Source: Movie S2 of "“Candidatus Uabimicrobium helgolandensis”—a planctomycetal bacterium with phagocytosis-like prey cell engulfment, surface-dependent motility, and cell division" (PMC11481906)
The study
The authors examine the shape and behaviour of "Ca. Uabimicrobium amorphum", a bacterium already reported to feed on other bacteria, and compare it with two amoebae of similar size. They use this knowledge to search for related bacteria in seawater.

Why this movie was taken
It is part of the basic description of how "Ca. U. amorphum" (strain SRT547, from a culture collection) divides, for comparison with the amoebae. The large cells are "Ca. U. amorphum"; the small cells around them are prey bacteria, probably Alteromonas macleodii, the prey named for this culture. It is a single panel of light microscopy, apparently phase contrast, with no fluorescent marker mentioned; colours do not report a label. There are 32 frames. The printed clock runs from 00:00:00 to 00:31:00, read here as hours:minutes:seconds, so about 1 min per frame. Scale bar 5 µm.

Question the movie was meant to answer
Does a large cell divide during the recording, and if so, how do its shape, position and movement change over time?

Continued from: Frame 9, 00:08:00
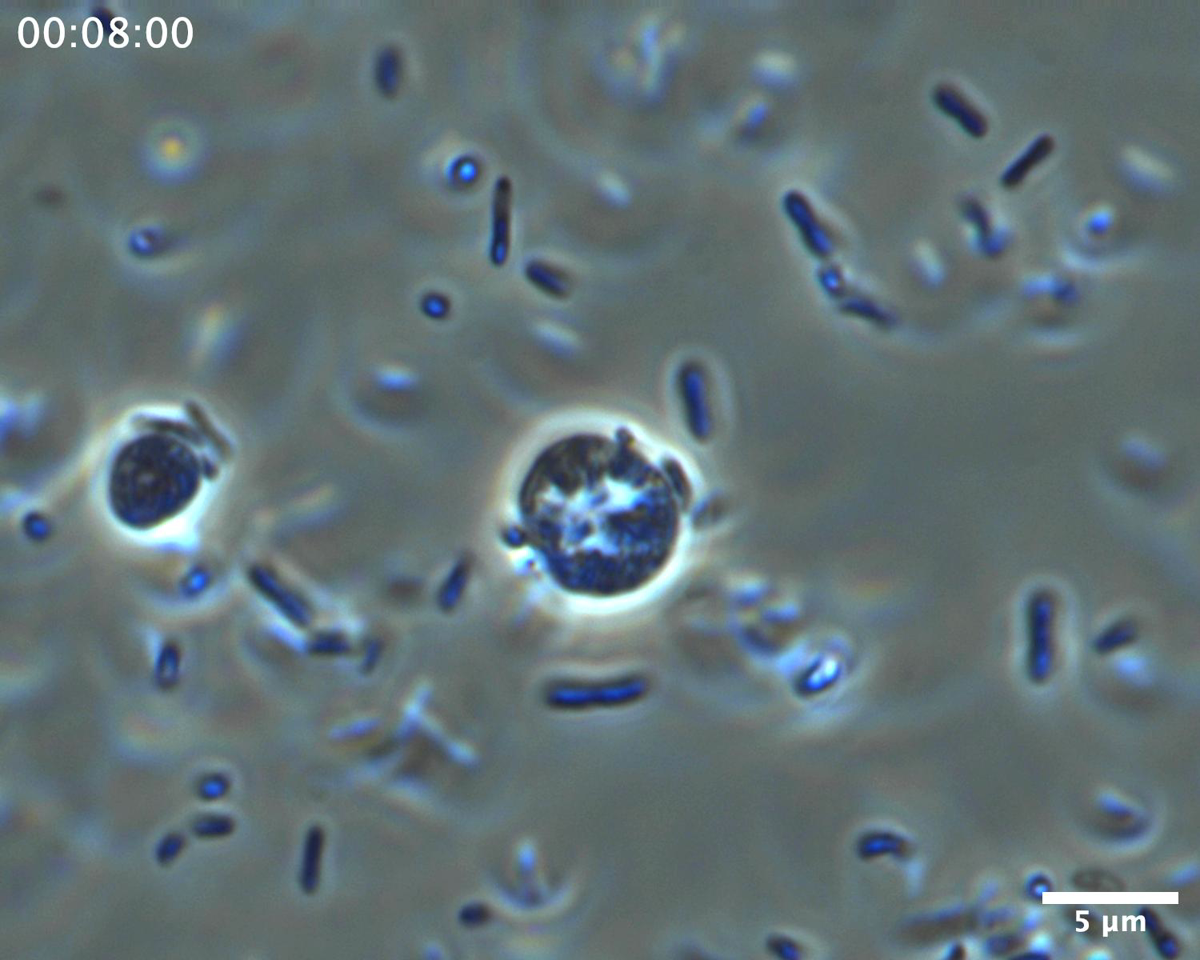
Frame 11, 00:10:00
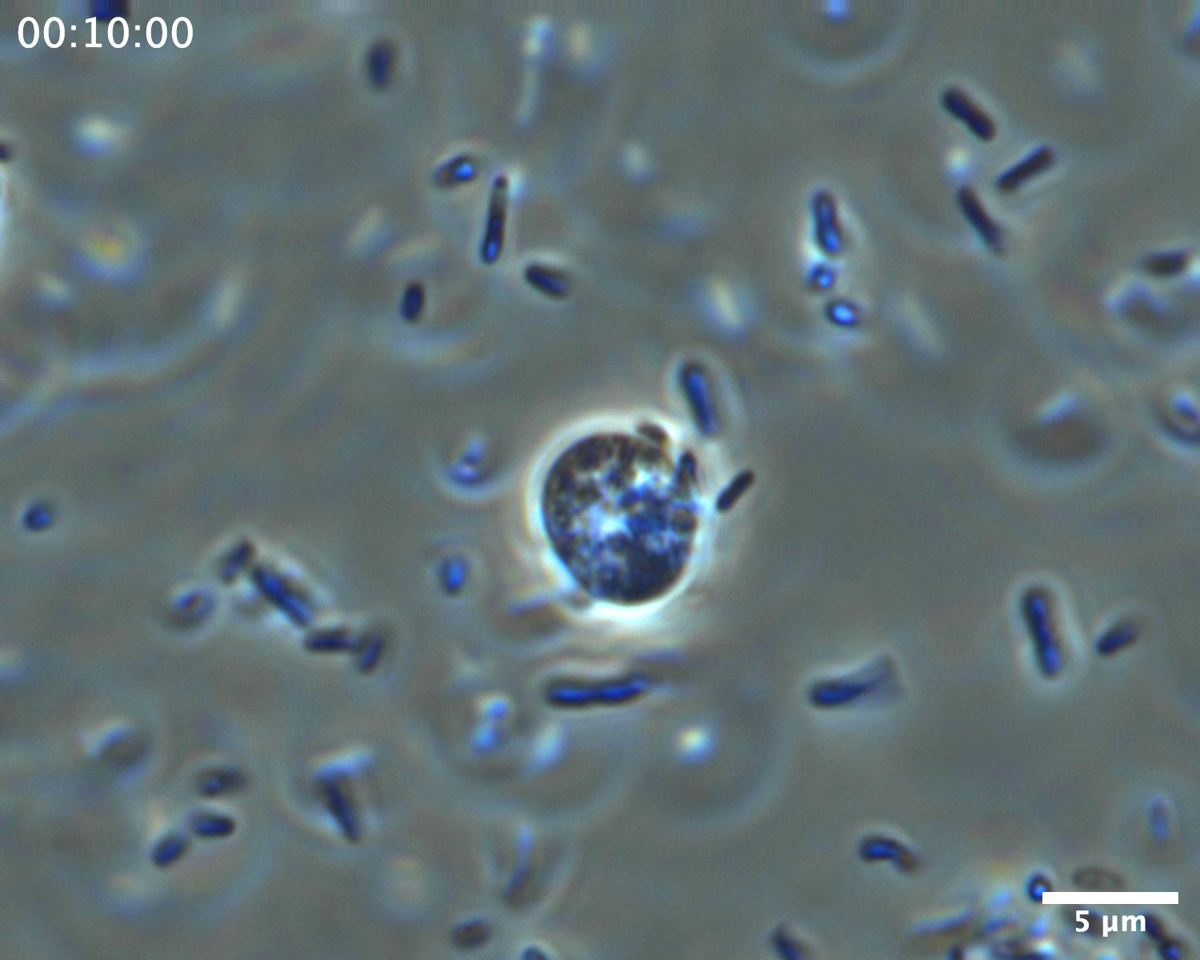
The larger predator is stirring its contents while it stays in place and undivided. The broad pale zone first draws together into one branching space near the cell centre by 00:09:00, then breaks up by 00:10:00 into small pale patches scattered among granular, dense material. Fluid-filled compartments that merge and split would explain this, as would flow or a focus change. The two dense masses did not stay apart, so the earlier hint of a step toward division is not supported. The cell lengthens slightly, to about 6.3 by 5.7 µm, without a furrow, and creeps under 1 µm. It keeps the small bodies on its prey-bearing side, while the one opposite is no longer seen; uptake is not shown.

The smaller predator glides another 6 µm by 00:09:00, stretching into an oval, then leaves the field. Two rods ride on its flank facing away from the direction of travel, so they probably adhere to its envelope. Nearby settled prey stay put, which again argues against a current.

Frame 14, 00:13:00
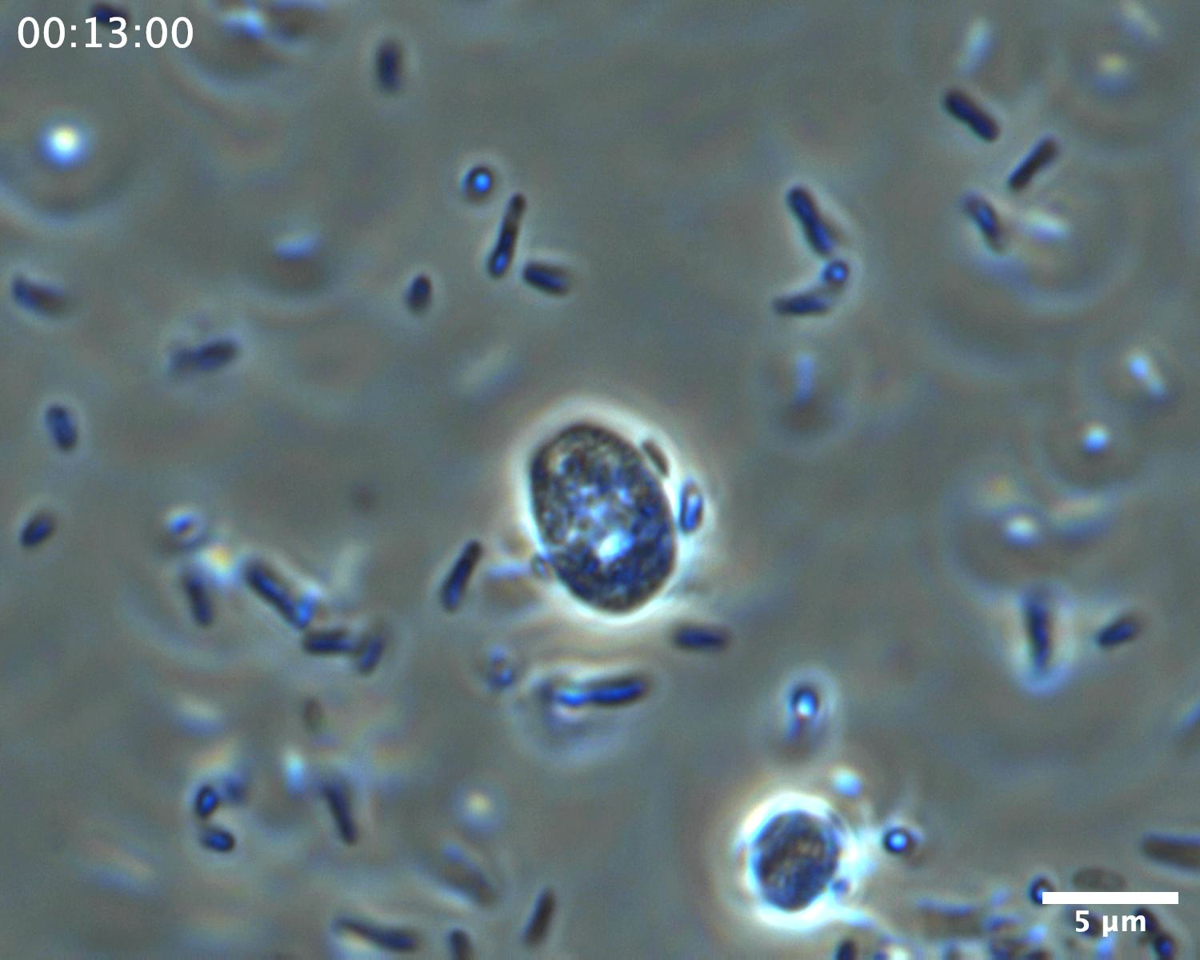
The larger predator is lengthening without dividing: it is still nearly round at 00:11:00, then stretches to about 7 by 5 µm by 00:13:00. It narrows as it lengthens, so the envelope and contents are probably being redistributed rather than growing. Elongation could prepare the cell for division, but this soft cell has changed shape before, and it has no furrow. Its centre shifts less than 1 µm, so this stretch does not accompany rapid travel.

Its pale spaces join broadly again, then split into small patches amid finer granules, leaving one compact bright spot off-centre. This fits vacuoles that keep remodelling, or a changing focal plane.

A rod held end-on for at least a minute appears shorter and beside the flank by 00:13:00, tilted or released; uptake is not shown. A small marginal body now lies outside the smooth envelope, so it is probably adherent prey rather than a bud.

Another small predator, about 3.4 µm across, enters and advances roughly 4 µm with rods close by. It is probably a different individual, as the earlier one left from a distant edge.

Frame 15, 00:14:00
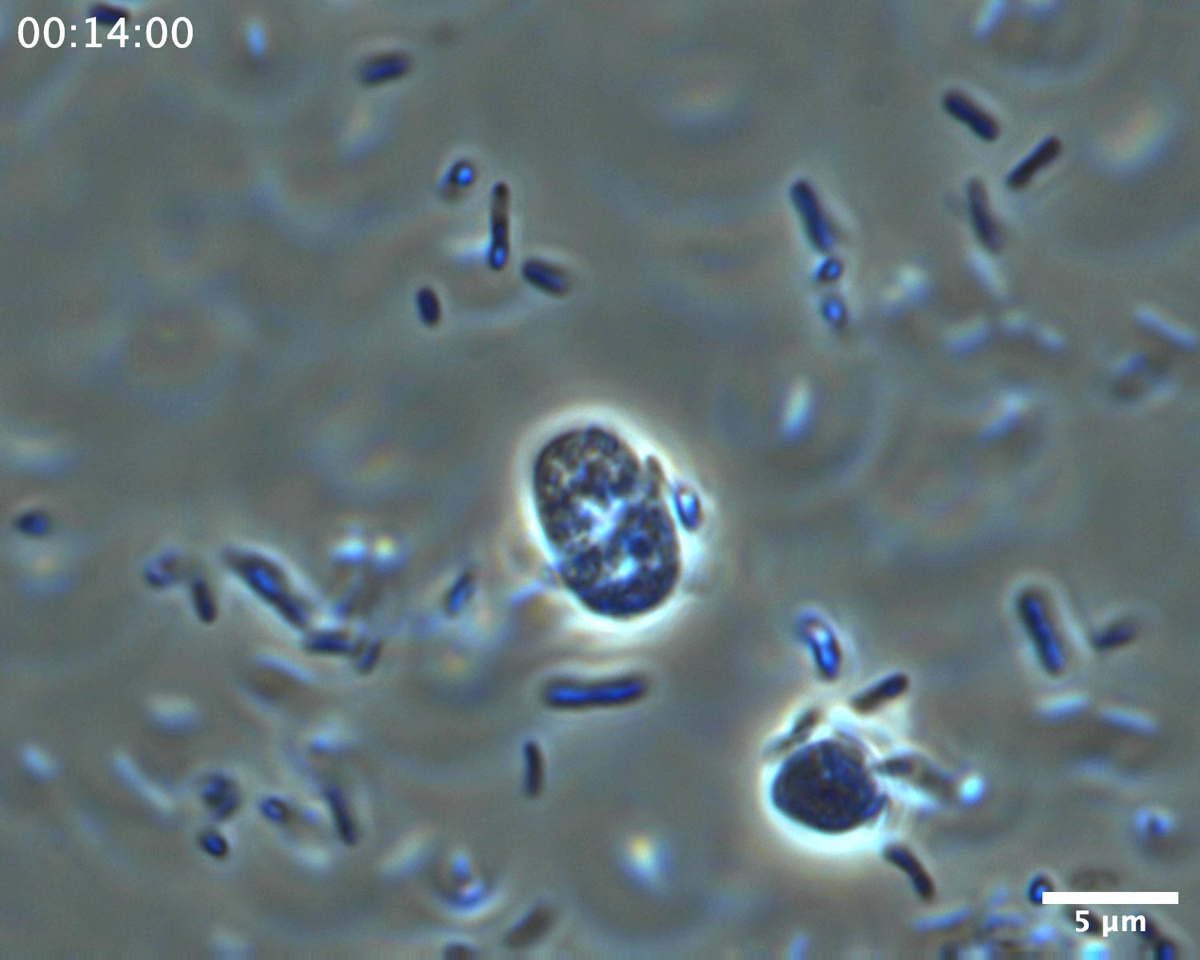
The larger predator may be starting to constrict, though the sign is still one-sided. It keeps its elongated shape of about 7 by 5 µm and hardly moves, while a shallow notch appears partway along the prey-bearing flank. Inside, the scattered pale patches have drawn into a branching band that runs obliquely from near this notch across the middle, partly parting the dense contents. An early furrow would explain the match between notch and band. However, a small rod-like body now lies in the notch, so adherent prey denting the envelope, or the start of uptake, is also possible. The band alone is weak evidence, since a similar parting earlier dissolved. A furrow should deepen and become visible on the opposite flank.

The smaller predator advances about 3 µm toward its neighbour and becomes angular, tapering where several rods crowd its envelope. It is probably gathering prey by contact, but none is seen to enter.

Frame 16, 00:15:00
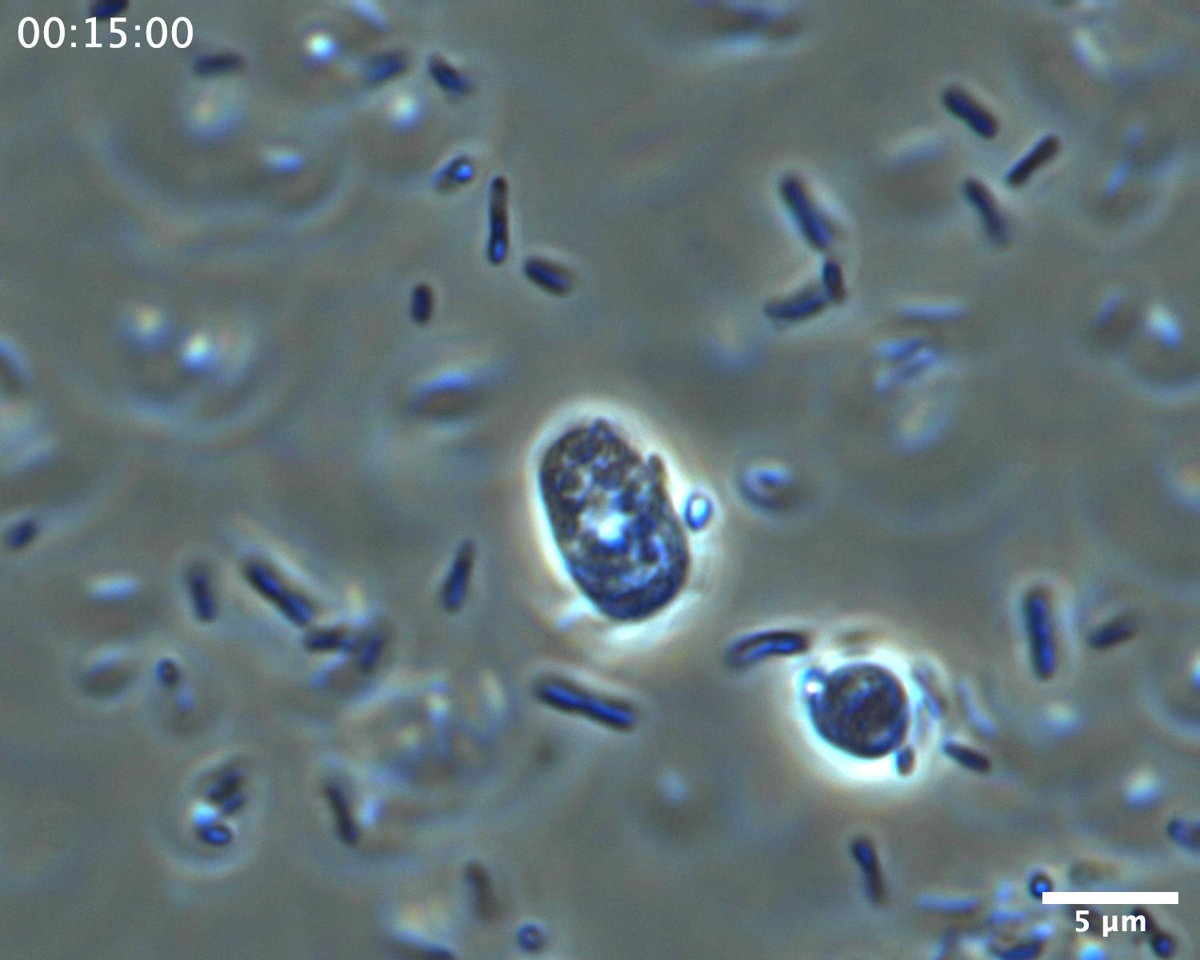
The larger predator stays elongated, about 7.5 by 5 µm, but the possible constriction has not progressed. The notch on its prey-bearing flank is no deeper, and if anything shallower. The small rod-like body still lies against the envelope there, while the opposite flank remains smooth. An adherent rod denting the soft envelope could therefore explain the notch as well as an early furrow could. The oblique pale band has also gathered into one compact bright spot near the cell centre, about 1 µm wide, with finer patches around it. This again fits fluid-filled vacuoles merging and splitting, or a focus change, rather than a lasting partition. The sustained elongation is the steadier sign of a possible prelude to division.

The smaller predator glides about 3 µm, ending slightly closer to its neighbour, and relaxes from an angular to a round shape about 3.5 µm across. Some nearby rods have changed position or orientation, probably pushed or released. A bright body sits in a shallow dent of its envelope, perhaps a rod seen end-on; that could be adhesion or the start of uptake, but no entry is shown.

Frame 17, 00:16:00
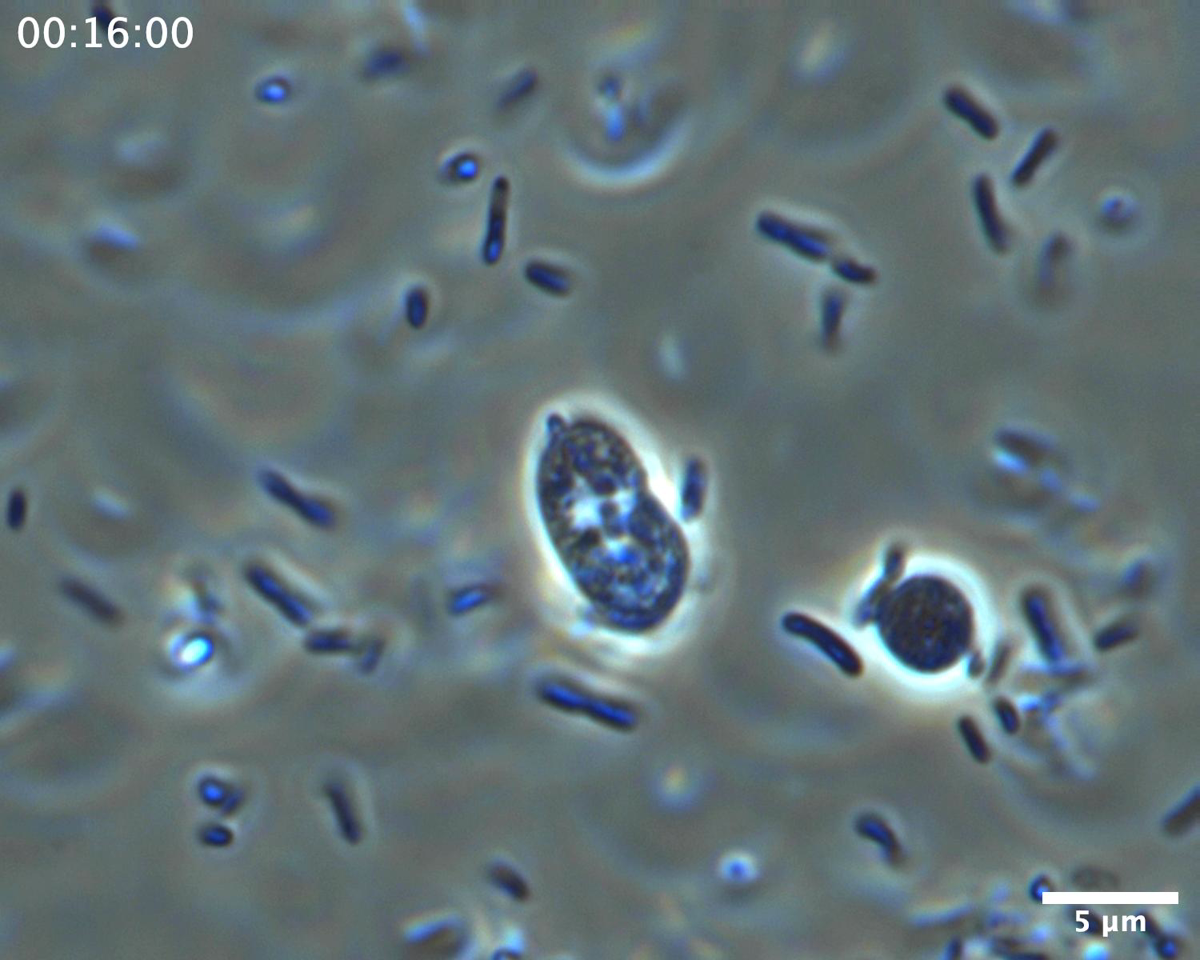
The larger predator is now more likely to be constricting. The notch on its prey-bearing flank has deepened into a clear indentation, and no rod fills it: the thin rod that pressed there is no longer seen, and the nearest rod lies across a gap. An adherent rod alone therefore cannot explain the dent. The cell has lengthened to about 8 µm and looks like two unequal, rounded lobes joined by a broad waist, about 4 µm wide. Pale spaces again extend across this waist, with small dense bodies among them, so contents may be parting where the envelope narrows. The opposite flank stays smooth, so the furrow is one-sided; a passing bend of the soft envelope remains possible. The mechanism that would pull it inward cannot be seen.

The smaller predator glides about 4 µm, stays round and about 3.5 µm wide. A small body keeps its place on the trailing side, probably adherent prey. The bright body in its dent is no longer distinct, and two rods now touch that flank, so reorientation is as likely as uptake.

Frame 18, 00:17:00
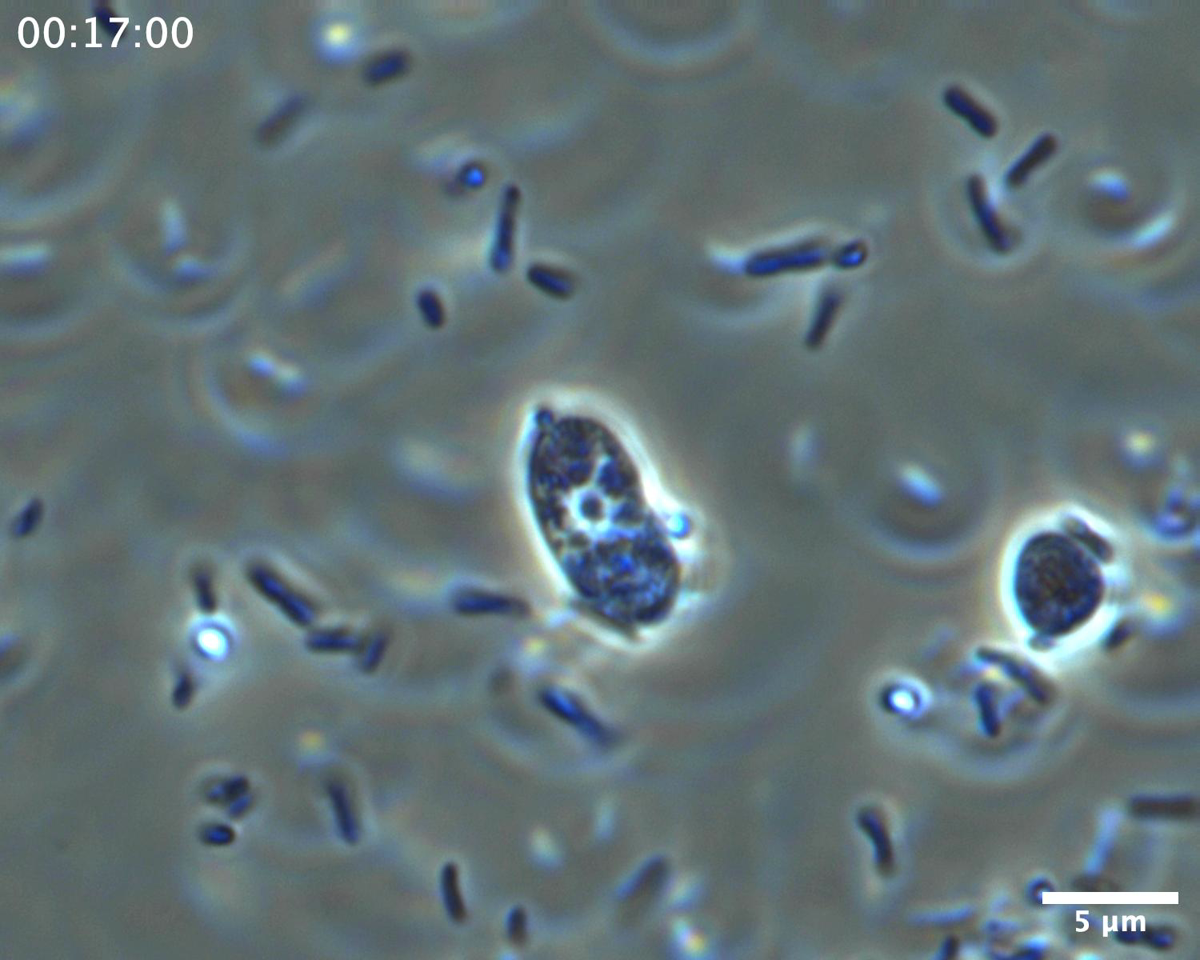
The larger predator keeps its two-lobed, elongated form but has slimmed, to about 8.3 by 4.2 µm, while its possible furrow has barely advanced. The indentation on the prey-bearing flank is still there but looks shallower, with the waist still about 4 µm wide, and the opposite flank remains smooth. A steadily tightening ring should have deepened it, so constriction is either slow and fluctuating or this is still bending of a soft envelope. The rod that lay across a gap now appears as a small body close to the dent, probably tipped upright; contact is possible, uptake is not shown.

Inside, the pale spaces have drawn into a branching ring around one dense body under 1 µm wide, much as at 00:05:00. This suits a vacuole holding prey remains better than a partition between daughters, although the far lobe stays densely packed and distinct.

The smaller predator glides about 5 µm away from its neighbour, through a prey group, and stretches to about 4 by 3.2 µm. A rod lies along its leading flank and a small body sits at its rear, probably adherent.

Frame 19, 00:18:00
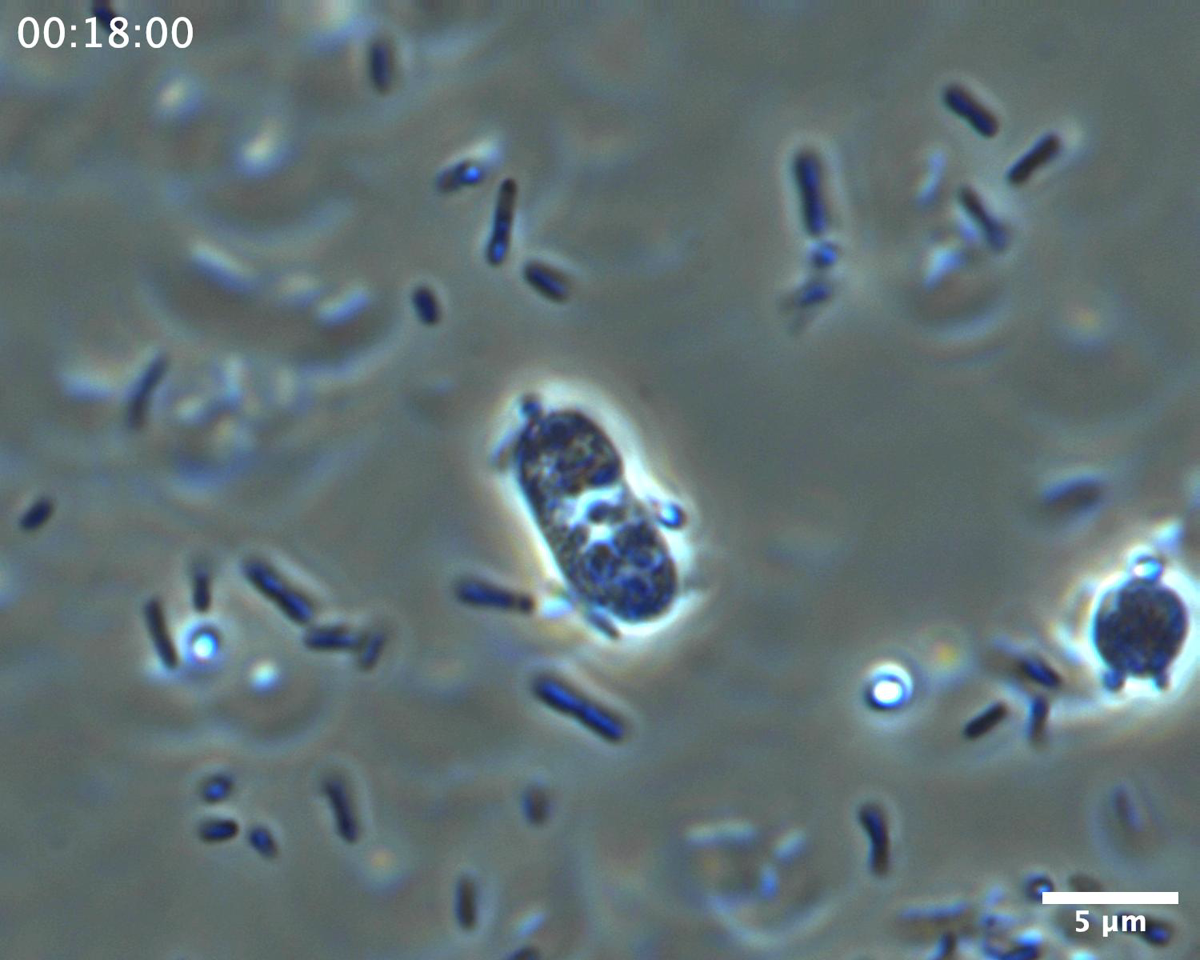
The larger predator now parts its contents more clearly at the indented waist, which strengthens the case for division. It has lengthened slightly to about 8.5 µm, with its waist down to about 3.7 µm, while its centre moves less than 0.5 µm, and the ring of pale space has become a short band between two dense, rounded lobes. This band meets the indentation on the prey-bearing flank, with one small dense body still inside it. Contents are probably being shared between prospective daughters, although vacuoles remodelling in a bent cell could look alike. The opposite flank remains nearly straight, so any furrow is still one-sided and far from complete. The small body near the indentation lies outside the envelope, against the shoulder of one lobe, so it does not fill the dent.

The smaller predator glides about 3.5 µm farther away and rounds up again, to about 3.5 µm. Two small projections on its trailing side and a bright body opposite are probably prey held end-on; entry is not shown.

